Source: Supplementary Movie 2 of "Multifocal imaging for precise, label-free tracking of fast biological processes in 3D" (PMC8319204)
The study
The authors place an adapter between microscope and camera that splits the light into four paths with lenses of different focal power, so four focal planes are recorded at the same instant on one camera chip. They use it on unlabelled moving samples, from whole animals to single sperm.

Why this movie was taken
It is one of several demonstrations at different magnifications. A living, foraging Hydra vulgaris, in an observation chamber 150 µm deep, is filmed by dark-field microscopy with a 4x objective. There is no label or treatment; brightness is scattered light, apparently shown in false colour (dark purple low, pale yellow high). Five panels in a row show the same animal: the left four appear to be the four focal planes; the fifth, right of a thin line, appears to be the extended depth-of-field image computed from them. Panels are not labelled and the plane order is not stated. The printed clock runs from 0.00 to 21.92 s, about 0.02 s per frame, but many successive frames are duplicates. Scale bar 200 µm.

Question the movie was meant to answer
How does the animal move and change shape over time, and how does its appearance compare between the five panels?

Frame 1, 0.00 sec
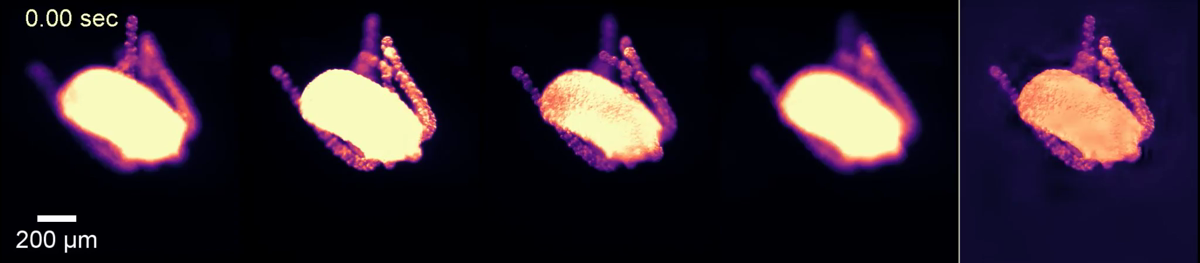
The animal is a Hydra polyp, a hollow tube made of two epithelial layers, ectoderm and endoderm, on either side of an elastic mesoglea. It has a foot at one end and a mouth ringed by tentacles at the other. From other work, muscle processes in the ectodermal cells run lengthwise and shorten the column, while those in the endoderm run around it and, working against the fluid-filled gut, lengthen it. A diffuse nerve net coordinates both. The tentacles catch prey with nematocytes, stinging cells packed into battery cells. The movie asks how body and tentacles move in three dimensions, which four simultaneous focal planes can capture without refocusing.

The polyp now appears contracted: its column is a stout oval about 700 µm long and roughly half as wide, though the 150 µm chamber probably flattens it too. Several tentacles lie back along its flanks and project past it, seemingly from the blunter, irregular end, which is therefore probably the head. Their beaded outline fits clustered nematocyte batteries. Dense tissue scatters so strongly that the column saturates in most planes, but one resolves a granular surface, probably epithelial texture. Most tentacles are sharp in the middle two panels, but the strand standing out from the convex flank is sharp in the first, so the tentacles already lie at different depths. A single frame cannot show whether the animal is contracting or relaxing.

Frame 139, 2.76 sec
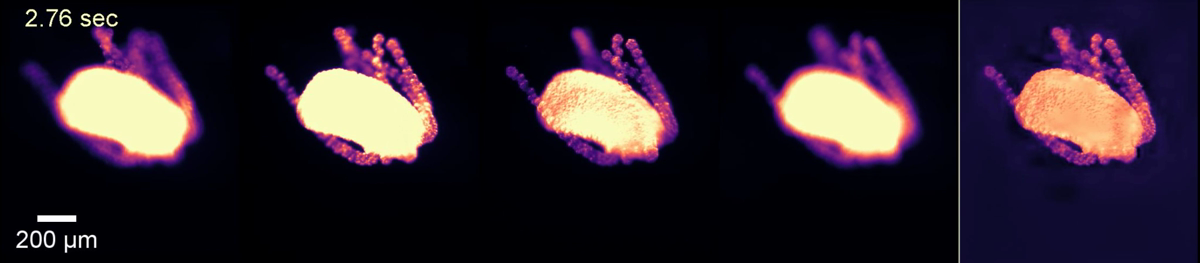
The polyp is moving its tentacles while its column stays contracted, so this is local tentacle bending rather than a whole-body contraction. On the upper flank, two overlapping tentacles separate into distinct beaded strands, mostly in the first 1.4 s. A third swings toward the presumed foot end, its tip shifting by roughly 180 µm. That tip was sharpest in the first panel and now also resolves in the second, so it has moved in depth as well as sideways. Its projected reach is shorter, from tilting, shortening or both.

Neighbouring tentacles move by different amounts, which favours active bending over drift, though water flow could contribute. Probably the longitudinal muscle processes on one side of each tentacle shorten under local nerve-net control. From other work, body-wide contraction bursts shorten the column as a unit, and none is visible here. The gap along the opposite flank widens slightly, which could reflect a slight change in column or tentacle shape.

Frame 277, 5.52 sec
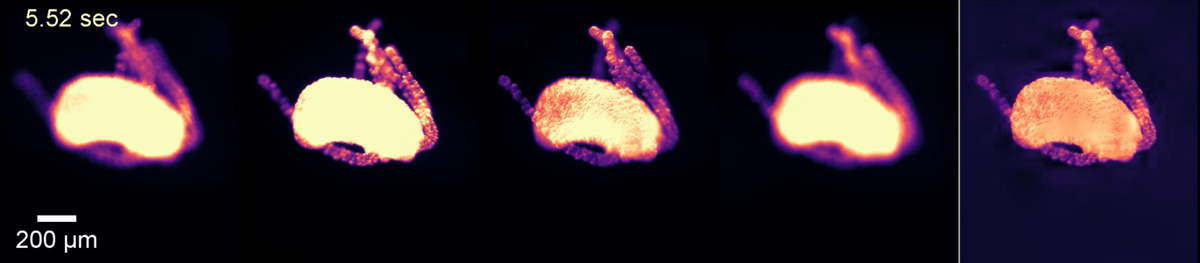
The column is now bending, while remaining contracted. Its foot-end half swings toward the lower flank, changing the oval into a bean shape with that flank concave and the opposite one bowed out. This progresses gradually, with little change in overall length. The gap noted earlier keeps widening as the body wall arches away from the tentacle beneath it, so column bending now explains much of that change. Probably the ectodermal muscle processes on the concave side shorten more than those opposite. The tentacle projecting past the foot end moves with it, so its displacement looks largely passive.

The tentacle that had swung footward reverses after about 3.7 s, its tip returning roughly 100 µm. A neighbour approaches until they overlap in projection. The returning tip now also resolves in the third panel, continuing its movement in depth. Granular texture becomes clearer at the foot end, perhaps because the tissue tilts, thins or shifts in depth.

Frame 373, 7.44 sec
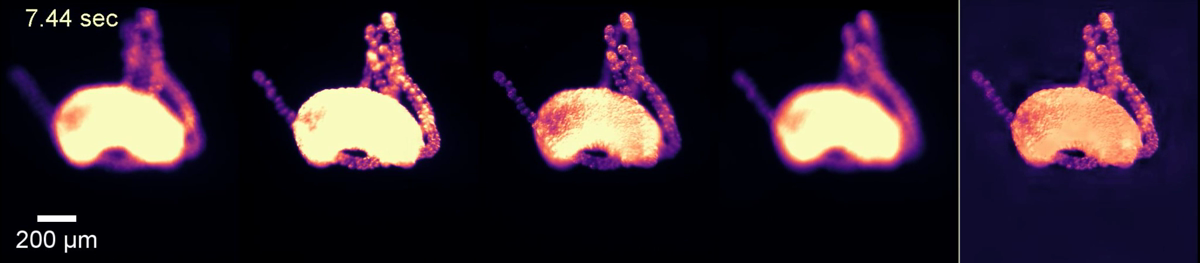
The column keeps bending towards its concave flank without lengthening. The foot-end half swings further round, and the bean becomes a more symmetrical arch. The gap along that flank stops widening and shortens, because the bending foot end now covers part of the tentacle beneath it. Continued unequal shortening of ectodermal muscle processes probably drives this.

The tentacles of the opposite flank continue the headward return begun in the previous interval and become more upright. The leading tip travels nearly 200 µm, and after about 6.8 s the strands part to leave an open loop, so they are moving separately. The tentacle past the foot end now rises and reaches slightly further while that end swings the other way, so the earlier passive reading no longer suffices and active bending or extension is likely.

A less scattering patch grows at the foot end. It appears in all four planes, so focus alone is unlikely to explain it; the wall may be thinning or tilting there.

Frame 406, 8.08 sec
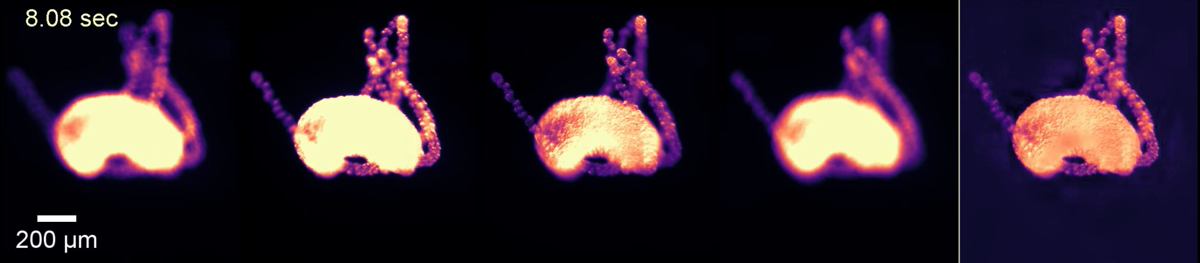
The contracted polyp mainly shifts bodily towards its concave flank, with a little further bending. The foot-end lobe moves about 55 µm, while the convex edge, the inner edge of the arch and the head-end lobe all follow by about 40 µm. Most of this step is therefore displacement of the whole column, with the small remainder deepening the arch and narrowing its concavity. A pull at an attached foot or water flow could carry the column, and asymmetric shortening of ectodermal muscle processes remains the likeliest cause of the bending. The column also draws away from the tentacle along its convex flank, widening the slit between them.

The tallest tentacle keeps swinging headward, its tip travelling roughly 75 µm and its beaded strand standing clear of its shorter neighbours, which barely follow. That again points to separate control of individual tentacles. The tentacle past the foot end keeps its tip nearly in place as the column retreats, so more of it is exposed, through stretching, active extension or simple uncovering. The less scattering patch persists but has stopped clearly growing.

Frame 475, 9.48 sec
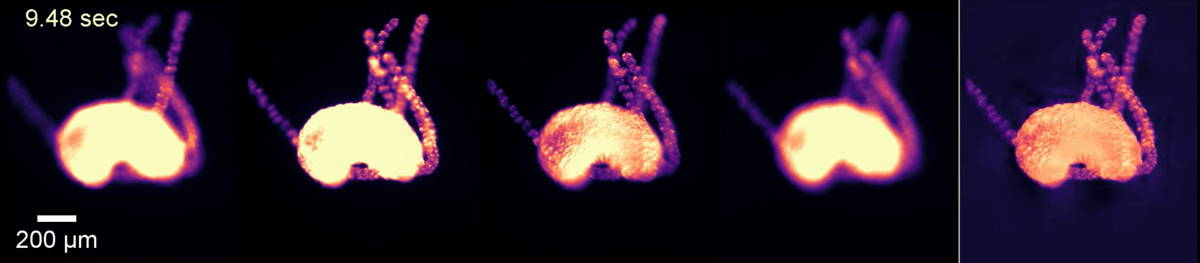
The polyp's column bending is slowing, while its tentacles keep rearranging. The foot-end lobe swings another 50 µm or so towards the concave flank, but the middle of the column and the head-end lobe follow by roughly 30 to 40 µm. Most of this step is therefore displacement of the whole column, with only a little added curvature, and much of it occurs before about 8.6 s. The ectodermal muscle processes on the concave side are probably holding their shortening rather than greatly increasing it. The tentacle past the foot end now shifts with the column, so it needs no active movement here.

The tallest tentacle swings about another 100 µm headward and separates from its neighbour's tip, opening the loop into two free strands. Its beads sharpen in the first panel and blur in the third, reversing the earlier depth shift. Such bending in three dimensions, distinct from its neighbour's, again favours local muscle control, although water movement could contribute.

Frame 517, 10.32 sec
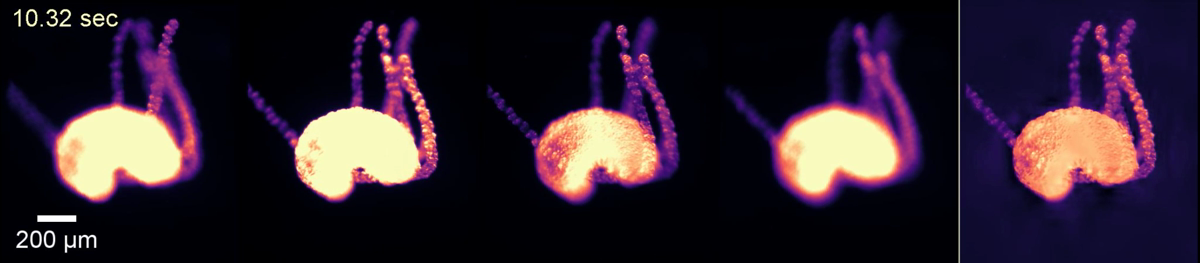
The polyp's column is mainly bending again, with a smaller bodily shift. The foot-end lobe swings about 75 µm further towards the concave flank, while the convex edge, the inner edge of the arch and the head-end lobe each follow by only about 25 µm. The arch deepens steadily and its ends draw slightly closer, so the ectodermal muscle processes on the concave side are probably shortening further, not just holding as I suggested before. The less scattering patch spreads towards the lobe's tip, consistent with the wall tilting or stretching there as it turns.

Two tentacles on the convex flank appear to cross: their tips converge until about 9.9 s, then part on opposite sides. The fainter strand swings footward, probably by over 100 µm, and stands nearly straight; its neighbour moves headward. Such opposed movements argue against common drift and favour separate muscle control. The tallest tentacle reverses slightly footward, but its base shifts too, so part of this is passive.

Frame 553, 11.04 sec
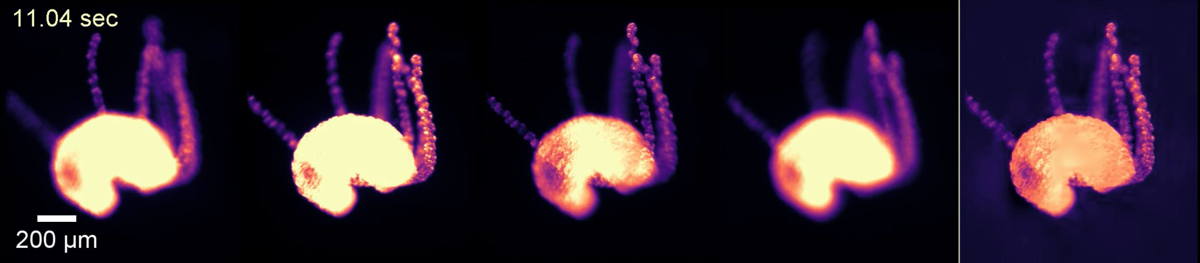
The polyp's column keeps bending at about the same rate while it also moves bodily. Over 0.72 s the foot-end lobe advances steadily by about 80 to 90 µm in the direction of bending, while the convex edge and head-end lobe follow by roughly 35 µm. The notch between the lobes deepens and the foot-end lobe narrows into a finger-like shape. Continued shortening of ectodermal muscle processes on the concave side fits this, perhaps with local squeezing by endodermal circular processes.

The less scattering patch condenses: its upper part fades while its lower part deepens and travels with the lobe. This suggests local thinning, folding or tilting of the wall rather than the simple spreading I described earlier.

The fainter tentacle swings footward, its tip by about 150 µm and its visible exit point by about 90 µm, so the column may also be rolling. The formerly tallest tentacle continues footward, crossing a neighbour that shifts headward, and starts to blur even in the first panel, indicating movement in depth.

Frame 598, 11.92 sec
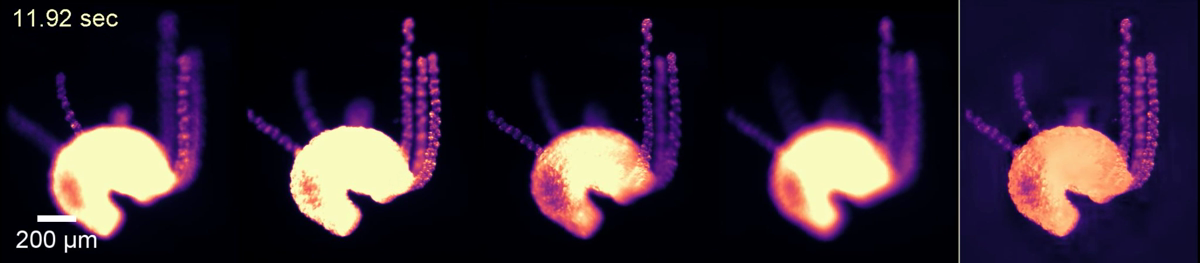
The polyp now appears to retract one tentacle rapidly while its column keeps bending. The formerly tallest tentacle, still sweeping footward across the convex flank, falls steadily from roughly 300 to 100 µm of visible length and ends as a blunt, broad stub. It is most distinct in the first panel, so it lies toward that side of the imaged depth, but its beads no longer resolve even there. The column edge retreats about 60 µm meanwhile, which should uncover more tentacle, and tilting within a 150 µm chamber could hide little of that length. Contraction by its ectodermal longitudinal muscle processes is therefore likely, and the thickening stub fits packed tissue, though blur widens it too and folding over or behind the column remains possible. No prey is visible.

The headward tentacles part into three nearly straight, parallel strands, so shortening is not shared by them. The footward strand keeps swinging footward and sharpens in the first panel while blurring in the next two.

The foot-end lobe advances about 110 µm, but the convex edge, notch and head-end lobe follow by about 60 µm, so roughly half is whole-column displacement and the rest further bending.

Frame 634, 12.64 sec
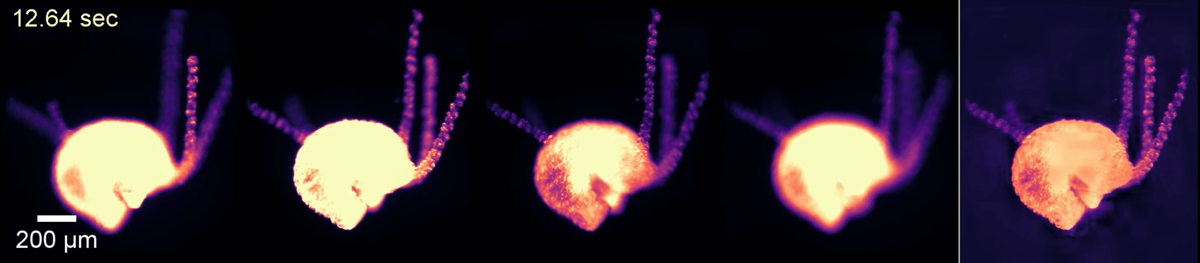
A blunt projection appears at the head-end half and closes the column's notch, without the column itself curling much more. The retracting tentacle disappears at the convex flank by about 12.2 s; from about 12.3 s the projection emerges on the opposite side, sharp-edged in the first panel, and meets the foot-end lobe in projection by about 12.5 s. It is smooth and scatters strongly, as a contracted tentacle would, and it may be the same tentacle, folded or swung across the column. The hypostome (mouth cone) is the alternative, but no mouth is visible. Overlap at different depths would look the same as contact.

The column's bodily drift reverses: it continues by about 20 µm until 12.3 s, pauses, then moves back roughly 60 µm after 12.4 s. The foot-end patch shrinks.

The footward strand loses about half its visible length as it closes on the tentacle past the foot end, which suggests a second muscular shortening, although part of it may be hidden. Meanwhile the outermost headward tentacle sweeps outward by about 200 µm until its tip leaves the view, so contraction is still confined to particular tentacles, not body-wide.

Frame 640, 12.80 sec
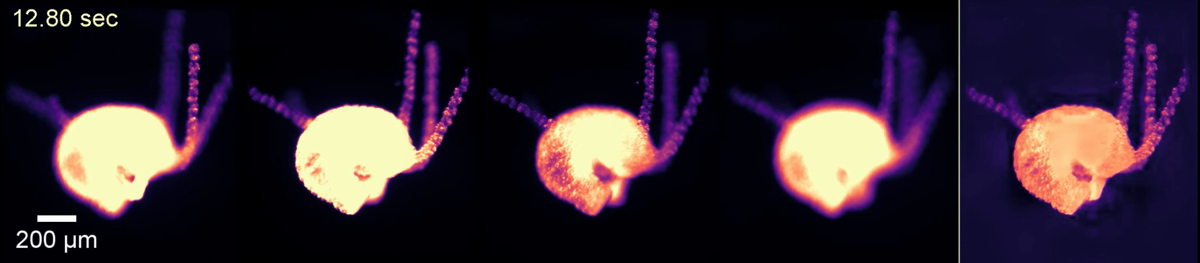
The whole polyp is now being carried quickly, rather than bending further. The column travels about 75 µm in 0.16 s, continuing the return towards its convex side, and the tentacles move the same way by roughly 65 to 95 µm while keeping nearly the same shape. Muscle acting on the tentacles separately would not produce such a shared shift. A pull at an attached foot, water flow or movement of the chamber could, and these frames cannot separate them.

A smaller change is internal: the projection from the head-end half advances about 30 µm relative to the column, covering more of the foot-end lobe. The slit between them closes from its outer end, leaving a pocket that darkens, especially in the first panel. This fits tissue pressing or sliding together, though overlap at different depths is still possible. The shortened strand beside the tentacle past the foot end merges with it in projection, leaving only a small bump, so it is still sweeping footward at another depth rather than simply retracting. The foot-end patch barely changes.

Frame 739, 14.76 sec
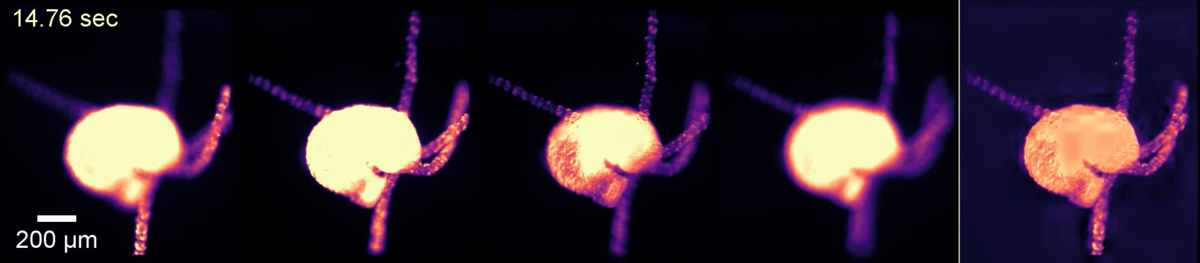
The polyp extends a contracted tentacle from beside the notch, because the projection there grows out into a beaded strand. It starts blunt, becomes a club with a narrow neck by about 13.4 s, and reaches at least 350 µm by about 13.7 s, when its tip leaves the view. Afterwards it mainly thins, scatters less and shows separate nematocyte batteries, as expected if packed tissue is stretched. It is probably the tentacle that retracted from the convex flank, since that one vanished just before and both lie toward the first panel's depth. Ectodermal longitudinal muscle processes are probably relaxing while fluid pressure, endodermal circular processes and mesogleal recoil lengthen it. In other work the tentacle endoderm has circular muscle processes but no nerve cells (PMC10942621). Unfolding may contribute.

The shortened footward strand passes its neighbour and shows as a dim bump on the far side from about 13.1 s, slides some 200 to 300 µm along the foot-end margin, then disappears there by about 14 s.

The column drifts about 60 µm along the extending tentacle's direction until 13.8 s, then returns. The foot-end lobe shortens and rounds; its old patch fades while another appears near its tip, suggesting wall rearrangement. Two headward tentacles bend outward and partly overlap, while the upright one changes little, so control remains tentacle-specific.

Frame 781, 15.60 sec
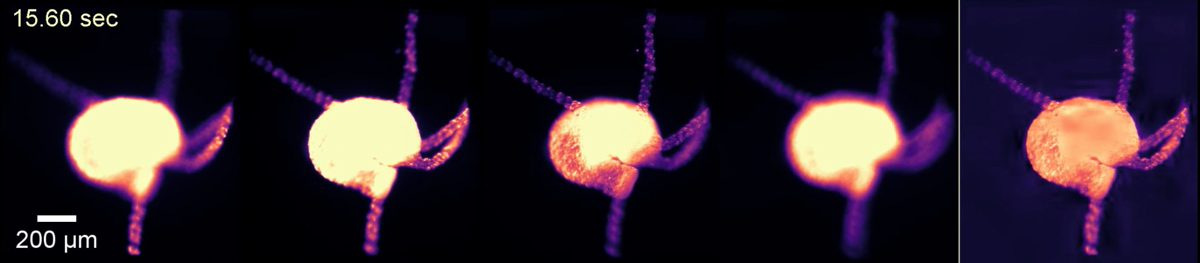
The polyp's column curls a little tighter while it stays contracted. The foot-end lobe swings about 40 to 60 µm towards the base of the newly extended tentacle, and the notch beside it closes steadily from a dark pocket to a thin seam. This probably reflects renewed shortening on the concave side, although overlap at different depths would also close the seam. The whole column moves gradually by about 35 µm towards its convex side, which bending alone would not produce. The less scattering patch on the lobe spreads, consistent with the wall stretching or tilting.

The extended tentacle now seems to leave the lobe's tip, but the lobe has simply covered its base. Its far end lies outside the view, so any further lengthening or retraction cannot be judged.

The footward tentacle swings headward by about 100 µm at its outer visible part, more than its base is carried. The two outer headward tentacles tilt away from the upright one and separate into an open loop, while the upright one changes little, so tentacle control still looks local.

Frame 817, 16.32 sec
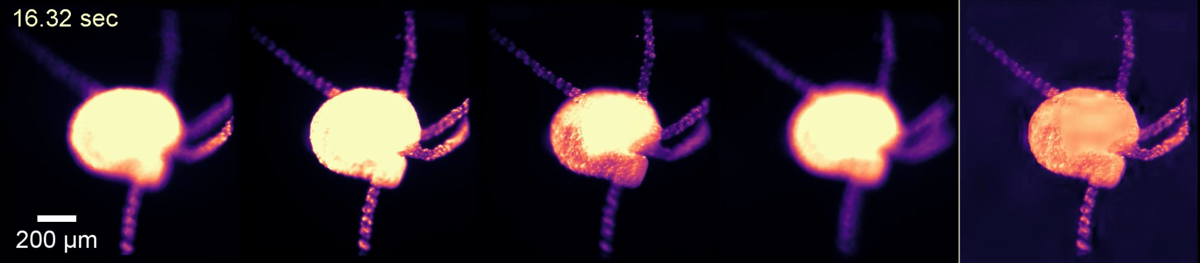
The polyp curls further while its column stays contracted. The foot-end lobe swings steadily by about 50 µm relative to the column, towards the bases of the outer headward tentacles. The seam beside it closes by about 15.9 s, and its tapered end becomes blunt and square. Continued shortening on the concave side probably drives the swing. The squared end could be the basal disc, but a turned or folded wall would look similar. The column also moves about 45 µm towards its convex side, mostly after 16.1 s, when the lobe is carried along too.

The recently extended tentacle now emerges from the opposite side of the lobe, which supports the lobe sliding across its base. About 60 µm more of it becomes visible, which fits uncovering as the column retreats, but its tip is outside the view, so a change in its length cannot be excluded.

The two outer headward tentacles pull apart, opening the loop as one straightens; their tips also lie beyond the view. The footward tentacle swings headward slightly more than its base moves, so local bending continues alongside passive transport.

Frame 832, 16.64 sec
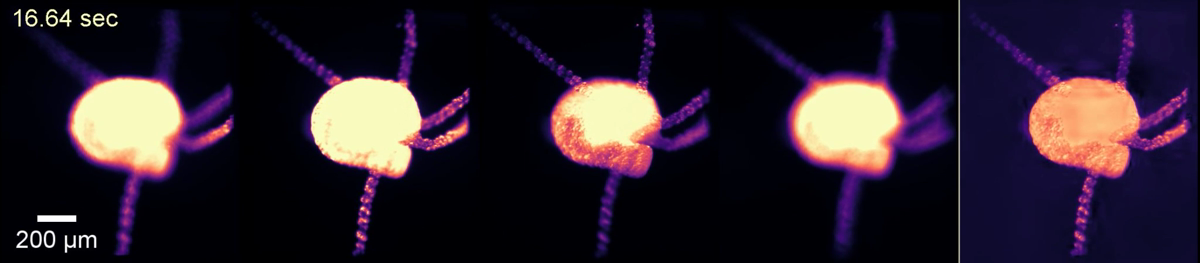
The polyp is now mainly being carried towards its convex side, with only slight further curling. The contracted column keeps its size and rounded outline while moving steadily by about 50 µm. The foot-end lobe and the bases of the headward tentacles travel almost as far, so passive transport explains most of the change. A pull at an attached foot or water flow could drive it. The lobe also slides about 25 µm further towards the outer headward tentacles, so the concave-side ectodermal muscle processes are probably holding or slightly increasing their shortening.

More of the tentacle beyond the lobe is exposed, by roughly 45 µm, about as much as the column's edge retreats. Its tip is outside the view, so uncovering explains this without any active extension. Less scattering, granular tissue spreads modestly along the column's margin beside the lobe, perhaps as the wall tilts or stretches.

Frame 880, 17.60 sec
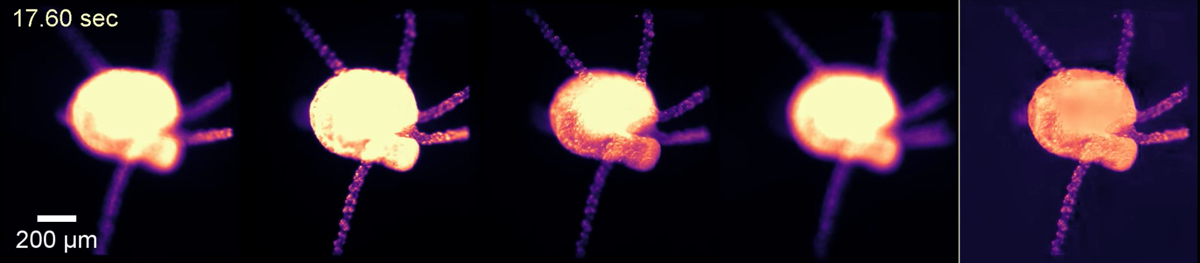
The polyp's bodily drift ends, and local reshaping takes over. The contracted column moves another 50 µm or so towards its convex side, then stops by about 17.0 s. A pull or flow acting on the whole animal has therefore probably eased. The foot-end lobe follows slightly less, then pushes outward alongside the outer headward tentacles by about 40 µm overall. A dent forms where it joins the column, making it a more distinct knob. Probably its ectodermal muscle processes relax while endodermal ones squeeze the neck, although a turn of the lobe would look similar. The less scattering tissue beside it sharpens, consistent with wall folding or tilting.

The tentacle beyond the lobe swings by over 100 µm at its outer part, against about 45 µm at its visible base, mostly after the drift stops, so active bending is likely. The footward tentacle also becomes steeper. A dim, blunt protrusion grows to nearly 80 µm on the column's margin opposite the outer headward tentacles. This is where the shortened footward strand was last seen, so it is perhaps that tentacle re-extending, outside the sharp planes.

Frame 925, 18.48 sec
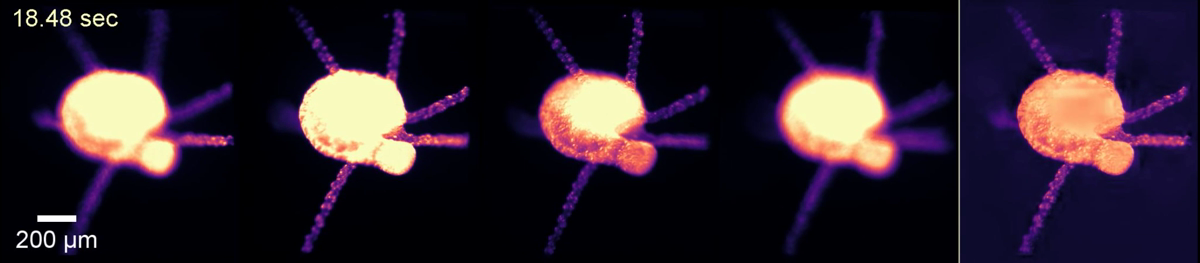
The polyp starts a new bodily drift while its foot-end lobe becomes more distinct. The contracted column moves steadily by roughly 55 µm away from the outer headward tentacles, about at right angles to the earlier drift towards its convex side. It therefore moves under a changed pull or flow rather than continuing the old one. The lobe lags, travelling about half as far in that direction and slightly outward. The cleft beside it reopens and the neck narrows. The lobe also rounds and its less scattering patch fills in, so tissue is probably packing or thickening there, perhaps as endodermal circular processes squeeze the neck, though a turn in depth could look similar.

The outer headward tentacles become more exposed as the column withdraws, but they also spread apart, suggesting some local bending. The tentacle beyond the lobe keeps swinging: its outer part moves about 150 µm, against 80 µm at its visible base. Opposite, the blunt protrusion lengthens by about 60 µm beyond the column's shift and is clearest in the first panel. This strengthens the idea of a re-extending tentacle, although unfolding or uncovering remains possible.

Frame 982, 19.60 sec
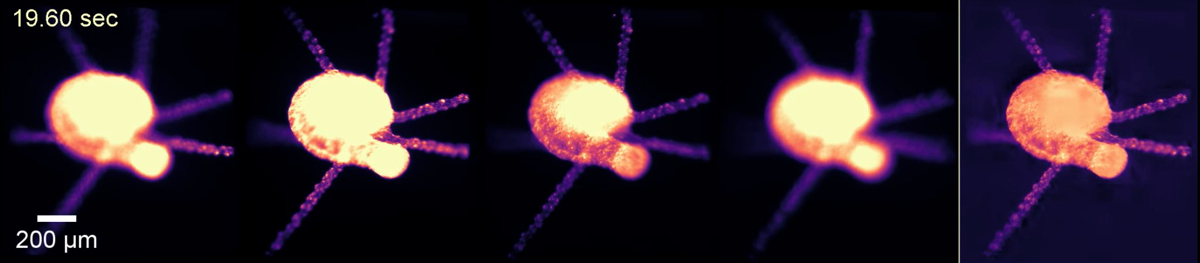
The polyp extends another tentacle opposite the outer headward ones, confirming that the blunt protrusion is a tentacle. Its tip advances about 120 µm, to the edge of the view, while the column edge beside it moves only 55 µm, so uncovering alone cannot explain the gain. Its longitudinal muscle processes are probably relaxing, as in the earlier extension. It is clearest in the first panel, as the shortened footward strand was, and it brings the visible tentacles back to six, so it is probably that strand lengthening again rather than a newly revealed tentacle.

The contracted column drifts steadily, slowing slightly. The foot-end lobe moves only about 35 µm with it, so the neck lengthens and shows more granular, less scattering tissue. The wall there is probably stretching, although a turn in depth could contribute.

The tentacle beyond the lobe swings about 145 µm at its outer part against 50 µm at its base, so it is still bending; the upper pair is mostly carried passively. Tentacles now radiate around the column, so its long axis is probably tilted towards the viewer, and the head-to-foot labels used so far remain tentative.

